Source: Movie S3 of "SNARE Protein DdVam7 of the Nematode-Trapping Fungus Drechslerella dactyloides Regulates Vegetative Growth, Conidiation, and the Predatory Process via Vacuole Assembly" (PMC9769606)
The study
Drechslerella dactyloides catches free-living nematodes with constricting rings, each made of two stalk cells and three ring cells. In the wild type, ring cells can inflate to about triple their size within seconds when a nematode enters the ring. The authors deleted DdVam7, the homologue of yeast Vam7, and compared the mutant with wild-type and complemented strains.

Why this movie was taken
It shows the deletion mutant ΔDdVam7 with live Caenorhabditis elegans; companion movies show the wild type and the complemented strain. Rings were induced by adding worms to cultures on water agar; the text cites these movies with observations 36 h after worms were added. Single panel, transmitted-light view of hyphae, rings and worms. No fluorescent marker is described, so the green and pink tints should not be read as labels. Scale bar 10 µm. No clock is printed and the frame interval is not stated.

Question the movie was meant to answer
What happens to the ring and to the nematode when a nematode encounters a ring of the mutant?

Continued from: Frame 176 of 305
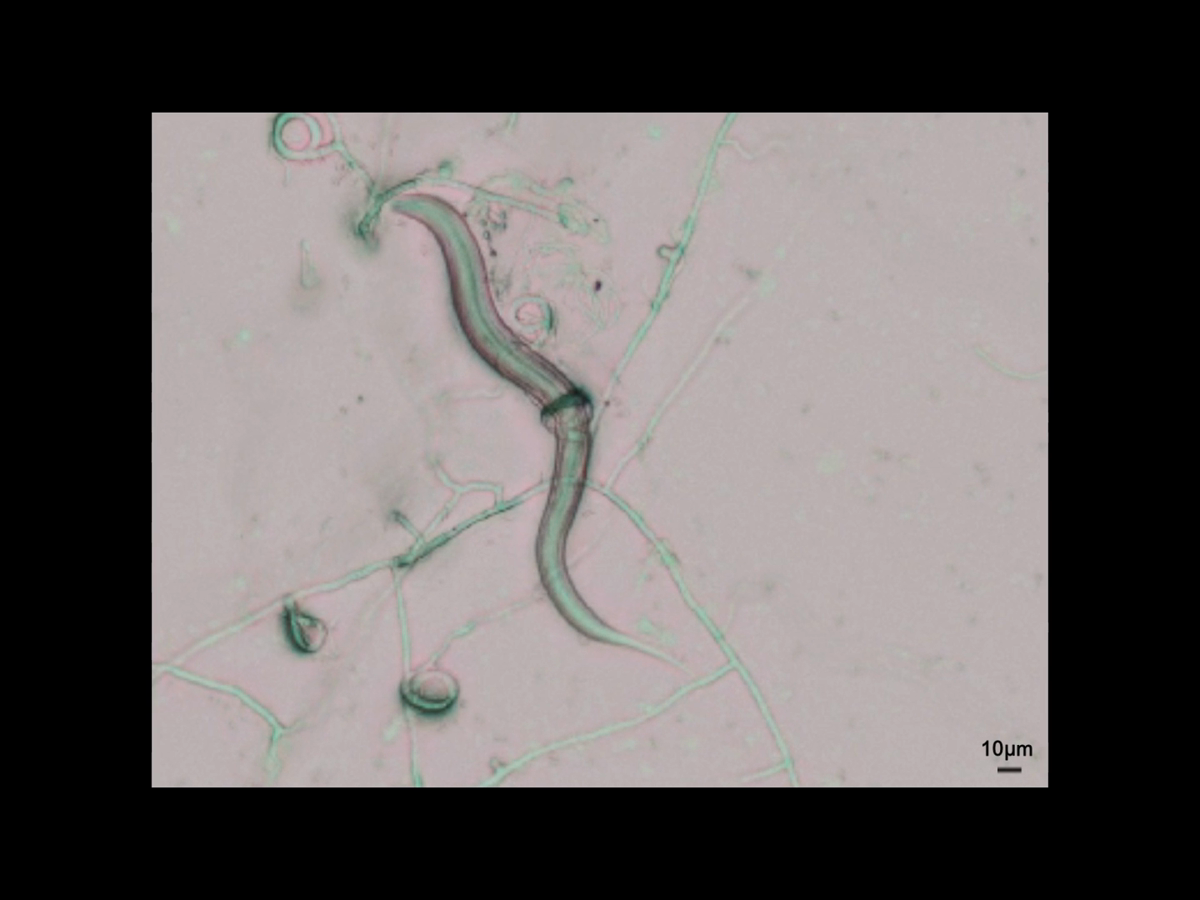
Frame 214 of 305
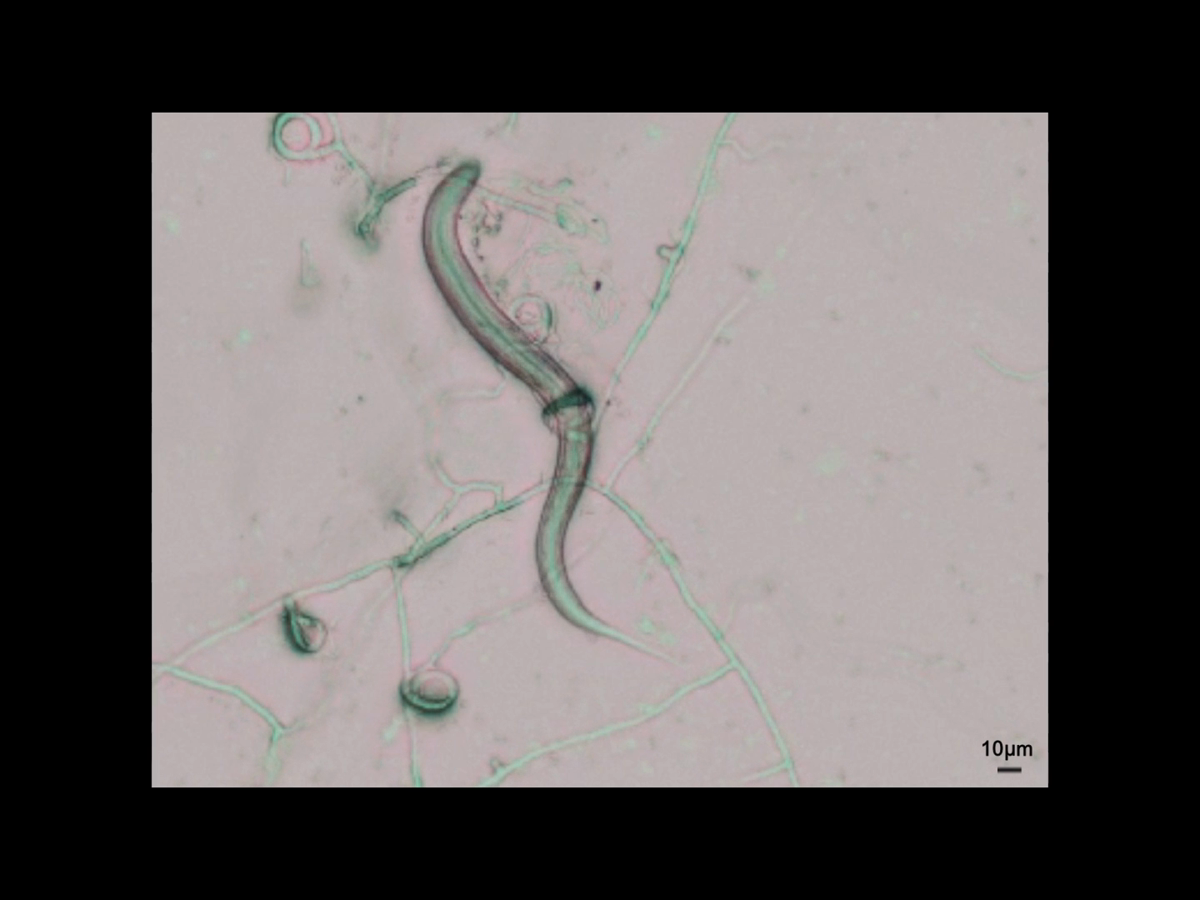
The worm's passage through the mutant ring has almost stalled, although its muscles are still working and the ring cells still have not inflated. The part beyond the ring gains only about 10 µm while the tail is drawn up by roughly 5 µm, far less than in the previous interval. The stall coincides with a new obstacle: the head presses its snout into the hypha ahead, slides along it, pushes it out of line, then swings quickly across and curls to the other side. The anterior body-wall muscle is therefore not paralysed.

The hypha in front is the likeliest brake. Friction in the ring may add to it, but the body now in the lumen is narrower than the stretch that already passed, so a worm wedged by its thickest part does not fit. Weak partial constriction could also slow a worm, but the collar neither thickens nor digs deeper into the body.

The pale fold across the body just behind the collar lies where the near rim meets the stalk, and the outlines there were present before the worm arrived, so it belongs to the trap and not to buckled cuticle. A worm that stops would not by itself mean the trap had fired.

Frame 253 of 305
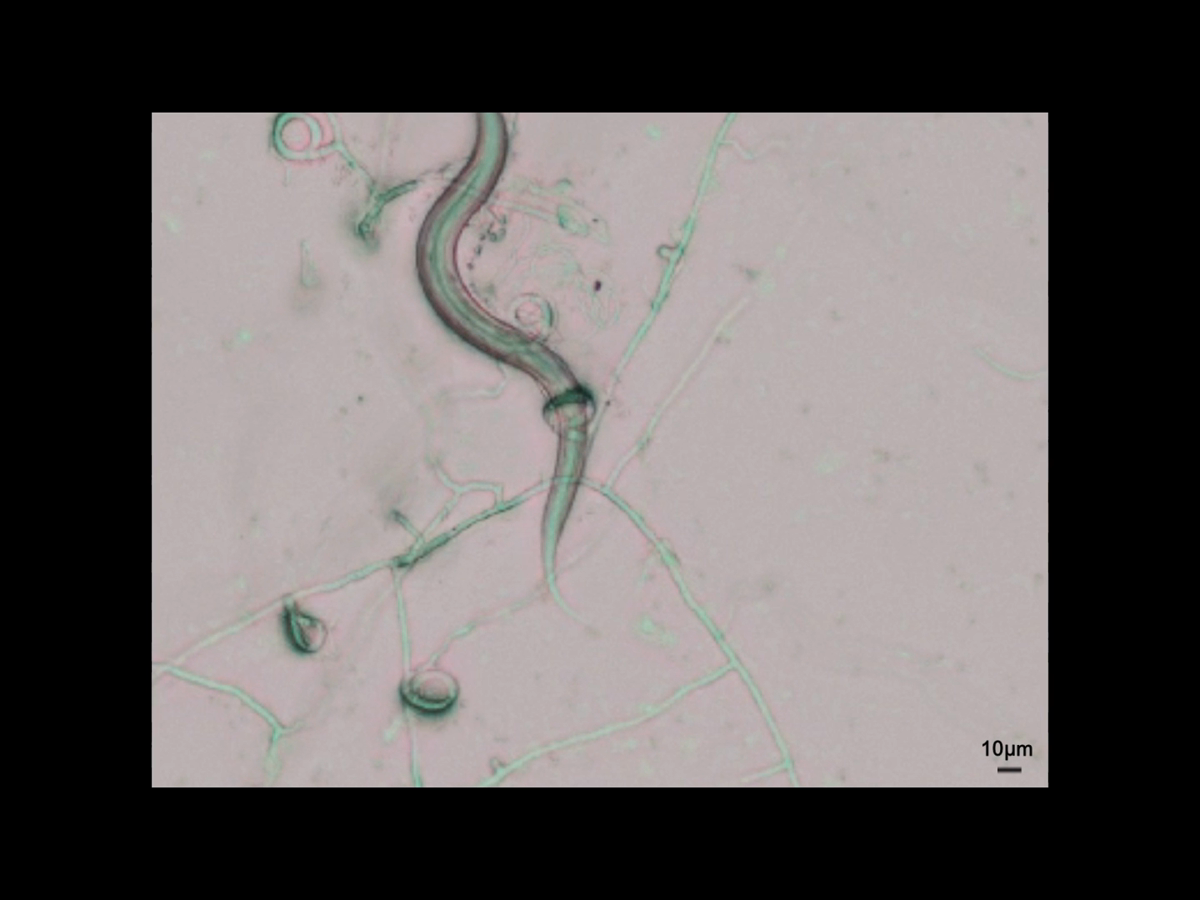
The worm has broken out of its stall and is sliding through the mutant ring again, so the pause was not a grip by a fired trap. Sliding resumes soon after the head swings over the hypha that had stood in its way; a deepening body bend then drives the head out of view, while the tail is drawn forward by 35–40 µm. About 150 µm or more of the animal now lies beyond the ring and roughly 95 µm behind it, so well over half has passed.

This timing suggests that the hypha, more than the ring, had held the worm back, although easing friction may also have helped.

The thinner rear body now enters the lumen, about 13 µm across just behind the ring, and the ring's near rim shows as an outline wider than the body. A constricting ring should follow the narrowing body inward; this one stays open, about 20 µm across. The tail has yet to clear the ring, so escape is not complete.

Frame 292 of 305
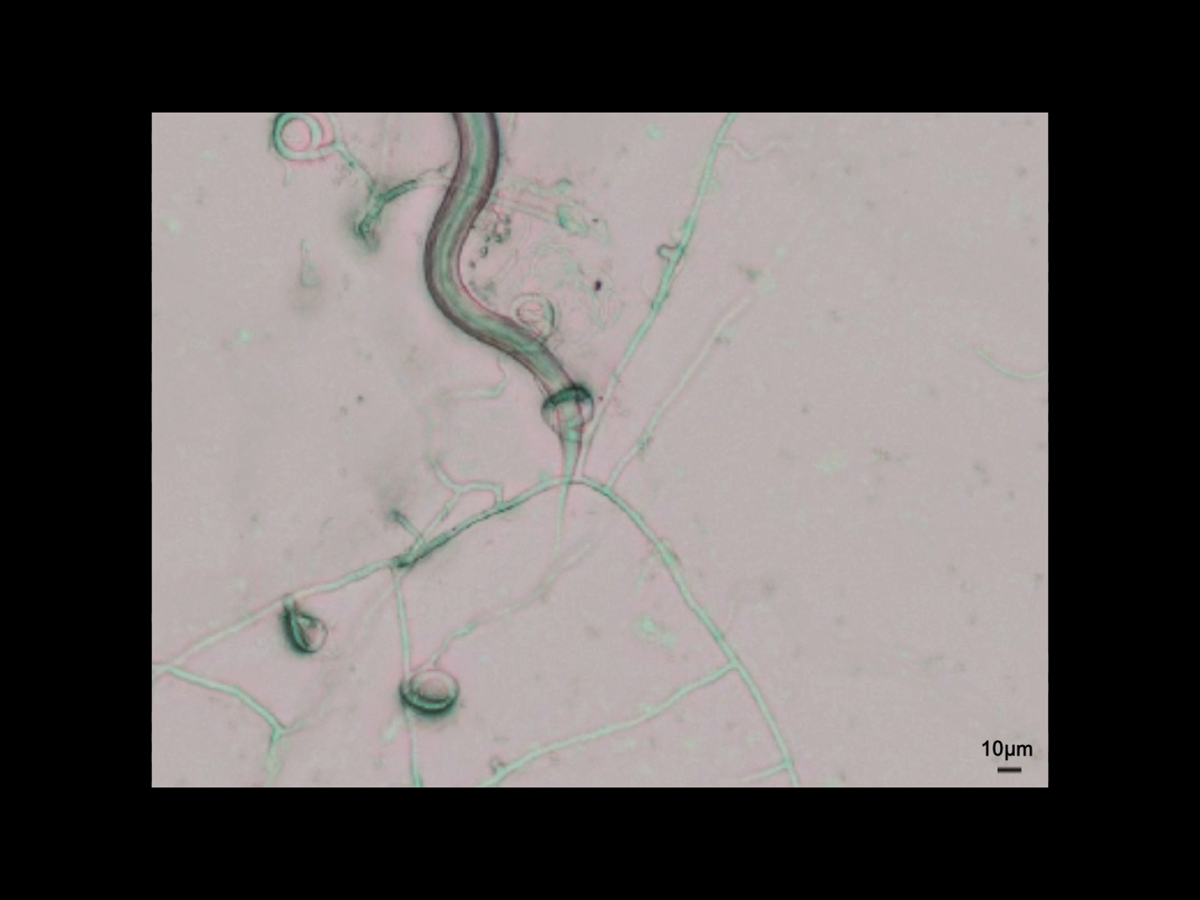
The worm is slipping its tapering tail through the mutant ring, close to escape, and the ring cells still have not inflated. It slides forward steadily with no new stall. The part behind the ring shortens from about 95 to roughly 65 µm, and much of that is now the whip-like tail tip.

The rear body in the opening is clearly narrower than the ring, whose open rim stands out around it, still about 20 µm across. Inflated ring cells would have closed that space, so this is the clearest sign yet that the ring has not fired. In the companion wild-type and complemented movies, firing turns the ring cells into bulging lobes that press into the worm's body; nothing like that is seen here. With only the narrow tail in the lumen and no hypha blocking the head, little is left to resist the worm, fitting the smoother slide.

Prolonged inner contact thus failed to trigger this ring. One ring per strain supports a role for DdVam7 but cannot give a firing rate.

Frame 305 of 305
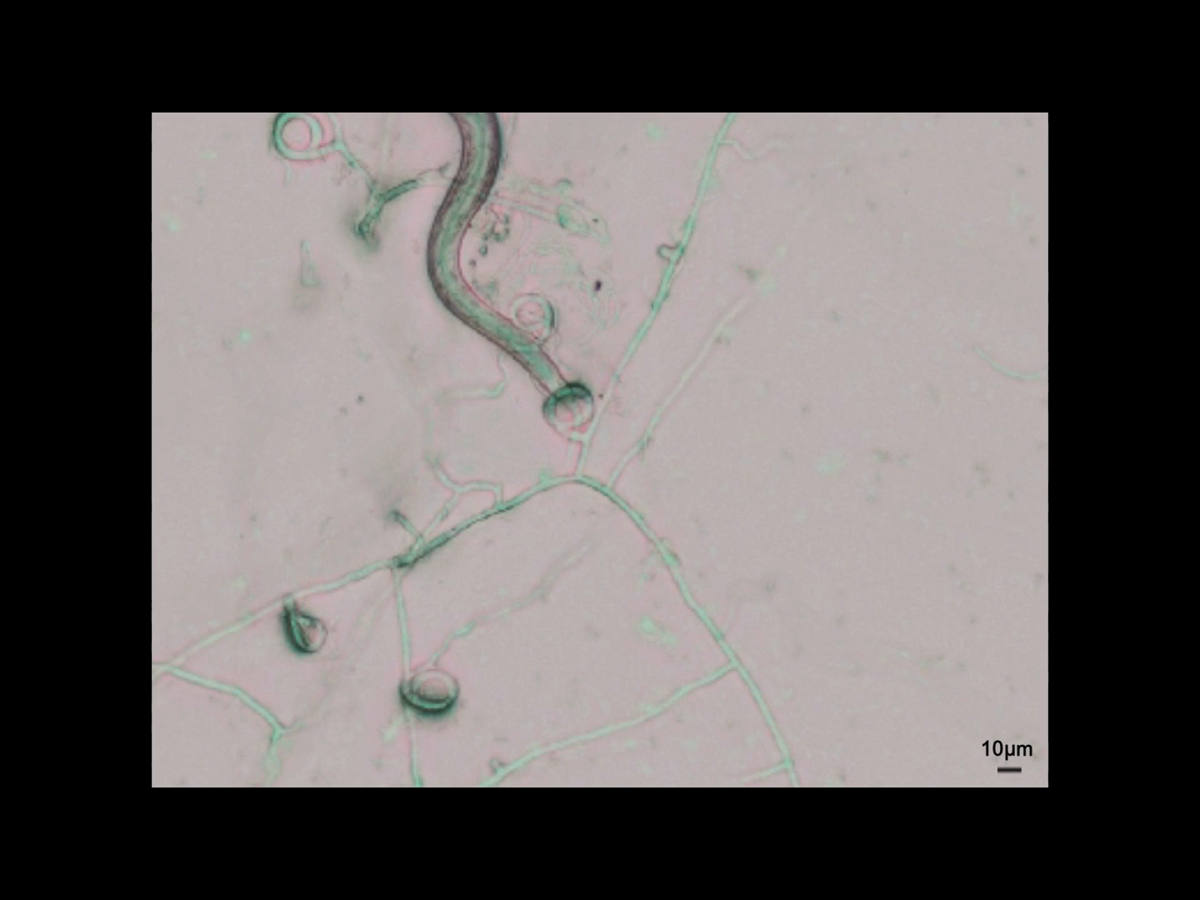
The worm has pulled most of its tail through the mutant ring, and the ring cells have stayed uninflated to the end. The part trailing behind the ring is drawn in along the body's own track, mainly in two quick steps. A hair-thin tail tip still crosses the lumen and trails beside the stalk on the entry side for about 15 µm or more, so the escape is nearly complete but final separation is not shown.

The ring keeps its width of about 20 µm and stands open on its stalk, tilted almost back to the pose it had before entry. The worm neither tore the ring off nor was held by it.

In this encounter, then, a built trap failed to capture prey. Loss of DdVam7 could plausibly block the vacuole or membrane fusion needed for swelling, but failed sensing or an immature ring would look the same. The companion movies show a wild-type and a complemented ring firing on their worms, which supports DdVam7 as the cause, but one ring per strain cannot decide how often mutant rings fail or which step is lost.

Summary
Drechslerella constricting rings are mechanical traps. In the wild type, contact from a worm inside the ring makes three ring cells inflate within seconds. That inflation needs water and extra or reorganised membrane; D. dactyloides ring cells store membrane in a vesicle-built reservoir that is used up on firing (PMC10651832), and vacuole fusion may help too.

The ΔDdVam7 mutant has built stalked rings with open lumens by frame 1. A C. elegans, probably a young larva about 260–270 µm long, reaches the base of one by frame 45 and has its head through by frame 74. Its body waves then drive it forward in surges, with about 90 µm beyond the ring at frame 148. It nearly stalls up to frame 214 while its head pushes against a hypha ahead, then slides on once the head has crossed it. By frame 305 only a hair-thin tail tip still trails through the lumen. The ring tilts with the worm but keeps its width of about 20 µm, and its lumen is open again at the end. A second worm leaves freely early on. No clock is shown, so durations are unknown.

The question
The mutant ring does not inflate when a worm threads it, and the worm passes almost completely through, alive and moving. The movie answers clearly for this one encounter. Frames 74–214 show entry and prolonged, snug contact without constriction; frames 253–305 show the narrowing body sliding through a ring that stays open. The last tail tip is still in the lumen at the end, so complete release is not shown.

In the companion movies, a wild-type ring and a complemented ring also hold a threaded worm uninflated for a while, but then their ring cells bulge inward and the worm stays held to the end of the clip. This supports loss of DdVam7 as the cause. With one ring per strain, the movies only partly answer for the mutant in general, and they do not distinguish failed sensing, failed membrane remodelling or an immature ring.

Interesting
1. The worm's stall need not come from the ring. It nearly stops while its snout presses on a hypha (about frames 192–214) and moves again once its head crosses (frame 218); the thickest part of its body had already passed. The hypha is the likelier brake, ring friction a possible helper, and weak reversible constriction less likely. Timed tracking of worms in rings with and without a hypha ahead, with ring-cell thickness measured at high resolution, would test this.

2. A neighbouring ring also stays open while the emerged worm's flank lies against or over it (frames 214–305). Outer contact may simply be ineffective, or this ring may share the defect; projection makes actual contact uncertain. Touching inner and outer faces with a microneedle in wild-type and mutant rings would separate these.

3. Granular remains, possibly a carcass, lie near the rings from frame 1. The mutant might occasionally kill worms, or merely colonise dead ones; my confidence is low. Long time-lapse with live and heat-killed worms, plus a hyphal stain, would show whether the mutant penetrates and digests worms that its rings never gripped.

